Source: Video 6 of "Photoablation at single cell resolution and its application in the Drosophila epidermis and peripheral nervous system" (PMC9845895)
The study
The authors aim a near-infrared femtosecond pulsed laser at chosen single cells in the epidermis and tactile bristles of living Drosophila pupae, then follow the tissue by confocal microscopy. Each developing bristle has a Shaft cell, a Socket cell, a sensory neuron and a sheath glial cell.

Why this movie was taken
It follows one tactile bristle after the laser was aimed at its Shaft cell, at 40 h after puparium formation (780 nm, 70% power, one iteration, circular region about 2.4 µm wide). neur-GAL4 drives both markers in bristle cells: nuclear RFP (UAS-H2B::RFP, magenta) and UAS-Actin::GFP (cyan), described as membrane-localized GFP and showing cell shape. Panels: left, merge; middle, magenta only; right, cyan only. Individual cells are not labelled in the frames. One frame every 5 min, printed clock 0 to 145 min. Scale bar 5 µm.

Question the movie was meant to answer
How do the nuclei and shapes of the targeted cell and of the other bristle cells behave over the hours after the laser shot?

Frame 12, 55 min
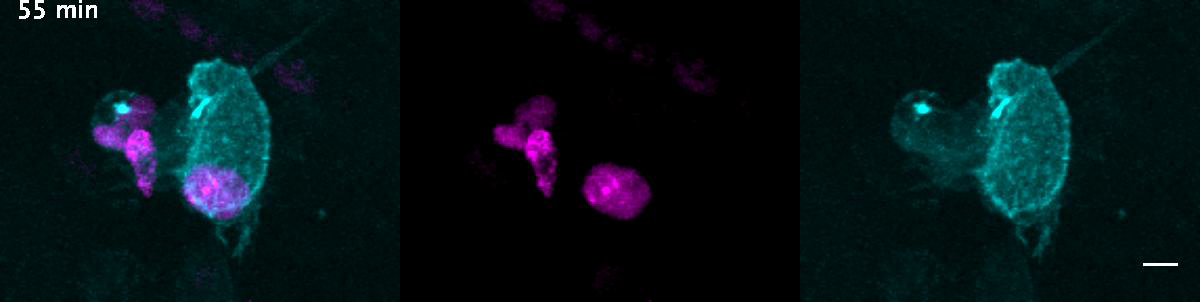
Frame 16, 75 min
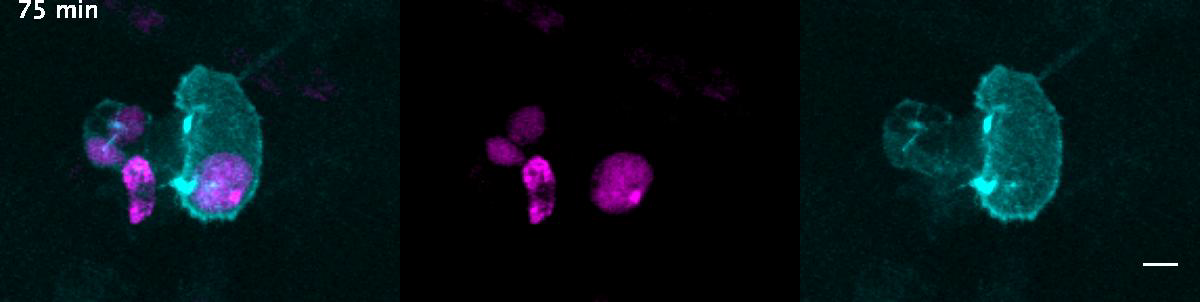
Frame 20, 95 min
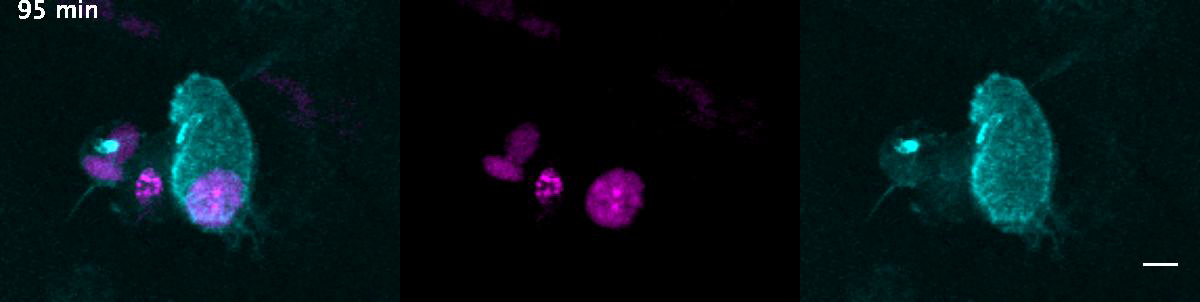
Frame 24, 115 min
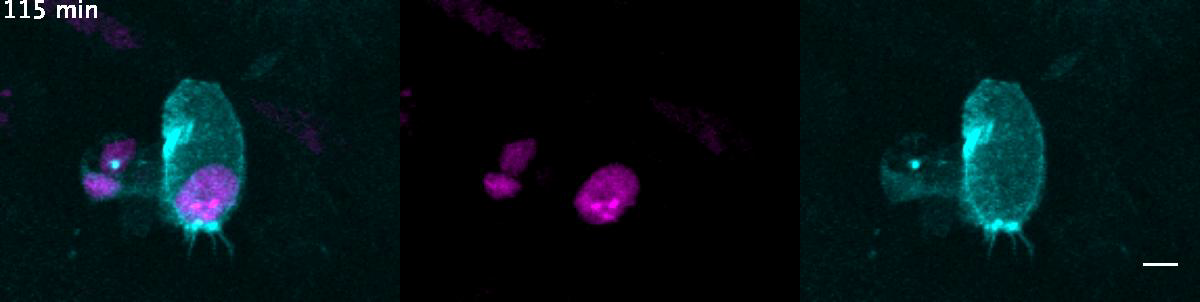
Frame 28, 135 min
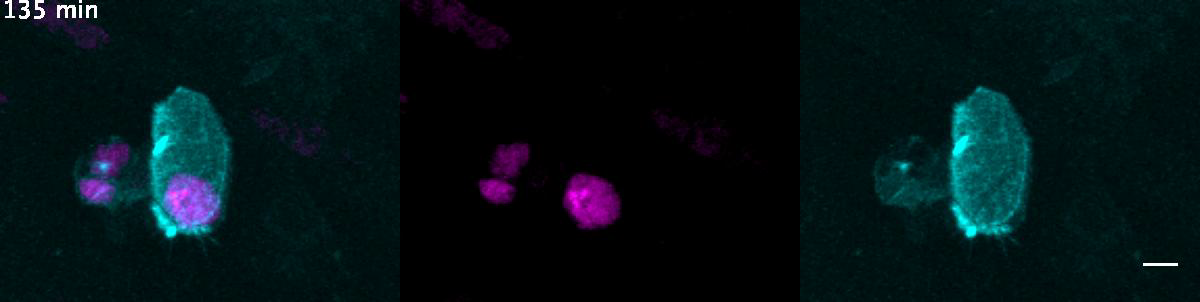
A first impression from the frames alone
Chromatin loss sweeps from one end of the nucleus, then passes through a ring of clumps. After a plateau to 75 min, H2B::RFP fails first in the half farthest from the neuron-sheath pair (80-95 min). The remaining cap rounds up and becomes peripheral clumps around dark gaps at 95-105 min, then almost vanishes by 110-115. A peripheral ring followed by a necklace of clumps is known from apoptotic nuclei. The late onset and the ordered sequence look more like a delayed death programme than direct laser rupture. The one-ended start is not explained by the shot. The partial return at 90 min shows that tilt contributes.

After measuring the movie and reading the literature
Lasered bristle nucleus fades from one end first
In one laser-shot fly bristle cell, the nucleus dims in steps from one end and its last piece becomes a small clumpy ring that vanishes by about 110 minutes; the cell is dying, but whether the one-ended order is real breakdown or partly the cell leaving the imaged depth cannot be settled from this movie.

Three tests this finding needs cannot be run: unprojected stacks, a caspase or envelope marker, and further shot Shaft nuclei. The claim therefore covers one nucleus, and the only comparable movie does not repeat its order (0 of 1).

Within that nucleus the order is real as an image. After the shot the Shaft nucleus keeps its histone signal for over an hour near the neuron-sheath pair, while the far part falls in steps: 107 to 69 between 40 and 45 min, 73-86 during 60-75 min, then 44, 12, 27, 2, 6 and 0 by 105 min. The near part is still 83 at 105 min, and almost nothing remains at 110 min. A second method without segmentation gives the same at four cut positions, and the untouched socket nucleus stays evenly split. Neighbouring nuclei do not dim. The stated plateau to 75 min is wrong for the far part.

The remaining cap becomes a ring of clumps: its centre falls from 169 to about 68 while the annulus stays bright. Yet the nucleus was perforated and uneven from the start, so the clumping is a progression, not a new event at 95 min.

What causes the one-ended order is open. The shot itself, in what looks like the same bristle, removed more from the near end (49%) than the far end (27%), so the less damaged end went first. My leading reading is ordinary delayed cell death seen in projection while the cell tilts or sinks out of the imaged depth. In its favour, signal partly returns at 90 and 100 min, and in Video 8 a dying nucleus vanishes and reappears within 10 min. Against it, the main drops at 80 and 85 min are not shared by the sheath nucleus, and sheath and socket do not vary together, so field-wide jitter is not the answer; only local sinking would do. Real one-sided loss, and two unequal caps fading at different times, both remain possible.

In Video 8 the Socket nucleus also shows ring-like fragments, but its damage is visible at 10 s and its two halves end up equal. An apoptotic programme is plausible, not shown.

The source paper already pictures this ring as 'nuclear condensation' followed by 'disappearance' and delamination in Fig 5. Delayed condensation and removal after femtosecond targeting of single nuclei is known from PMC5501159. What is left as new is the one-ended order in one nucleus. A deep, unprojected stack every minute with a caspase reporter, over several shot cells, would decide it.

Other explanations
1. Genuine one-ended chromatin loss (local rupture, nuclease action or one-sided engulfment), about 25%. For: near part flat while far falls in two steps; robust to method and cut; controls steady; main drops not shared by the sheath nucleus. Against: partial returns, 0 of 1 repeat, no marker.
2. Shot geometry: lesion leaves two unequal caps and the thinner fades below the clipped black level first, about 20%. For: a dim gap separates two caps at 45-80 min. Against the simple form: in Video 5, apparently the same bristle, the lesion lies toward the near end, which lost 49% against 27% for far (hand-placed ellipse), so the less damaged end went first.
3. Slow leakage or necrosis after direct rupture as sole cause, about 4%. For: immediate damage. Against: near part holds to 75 min. Not separable from apoptosis without a marker.
4. Bleaching, in-plane drift, display change or splice, about 1%. Against: steady control nuclei. The duplicated magenta is outside frames 17-23.

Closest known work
Nearest outside the source: PMC5501159, 2Phatal (opened). Same: focal femtosecond light on one nucleus, then delayed pyknosis, fragmentation and disappearance from about 2 h in mouse neurons; condensation then extrusion at 1-6 h in zebrafish hair cells. Differs: dye bleaching without an ablation hole, apoptosis tested; no order along the nucleus in the passages read. 
PMC9845895, source (opened): condensation, disappearance, delamination of this very nucleus. 
PMC4316155 (opened): cytosolic femtosecond shot in HeLa gives apoptosis-like death within minutes; different target and timing. 
PMC2713420 (opened): apoptotic nuclear events depend on caspase-3; no ring sequence in passages read. 
PMC9359995 (search abstract only): compaction precedes caspase-3 activation in neurons. 
The ring-necklace-collapse staging (Toné and colleagues) is recalled and was not found by search: a lead only. 
Left as new: only the one-ended order, in one nucleus.

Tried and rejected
Bleaching or display change: rejected by steady controls. Segmentation or cut-position artefact: rejected by the watershed-free measure at four cuts. Whole-field focus jitter as main cause: came out against, since the largest drops have no matching sheath change and sheath and socket do not covary; this weakens my own preferred reading. 'The shot hit the far end': contradicted by Video 5. Repeat in Video 8: not found. Depth proxies from cyan spots and faint nuclei: contaminated or too variable. Fixed window after 135 min: contaminated by the socket nucleus. Search for polarised nuclear disassembly: no match, weak evidence of absence. Shaft identity follows the authors.

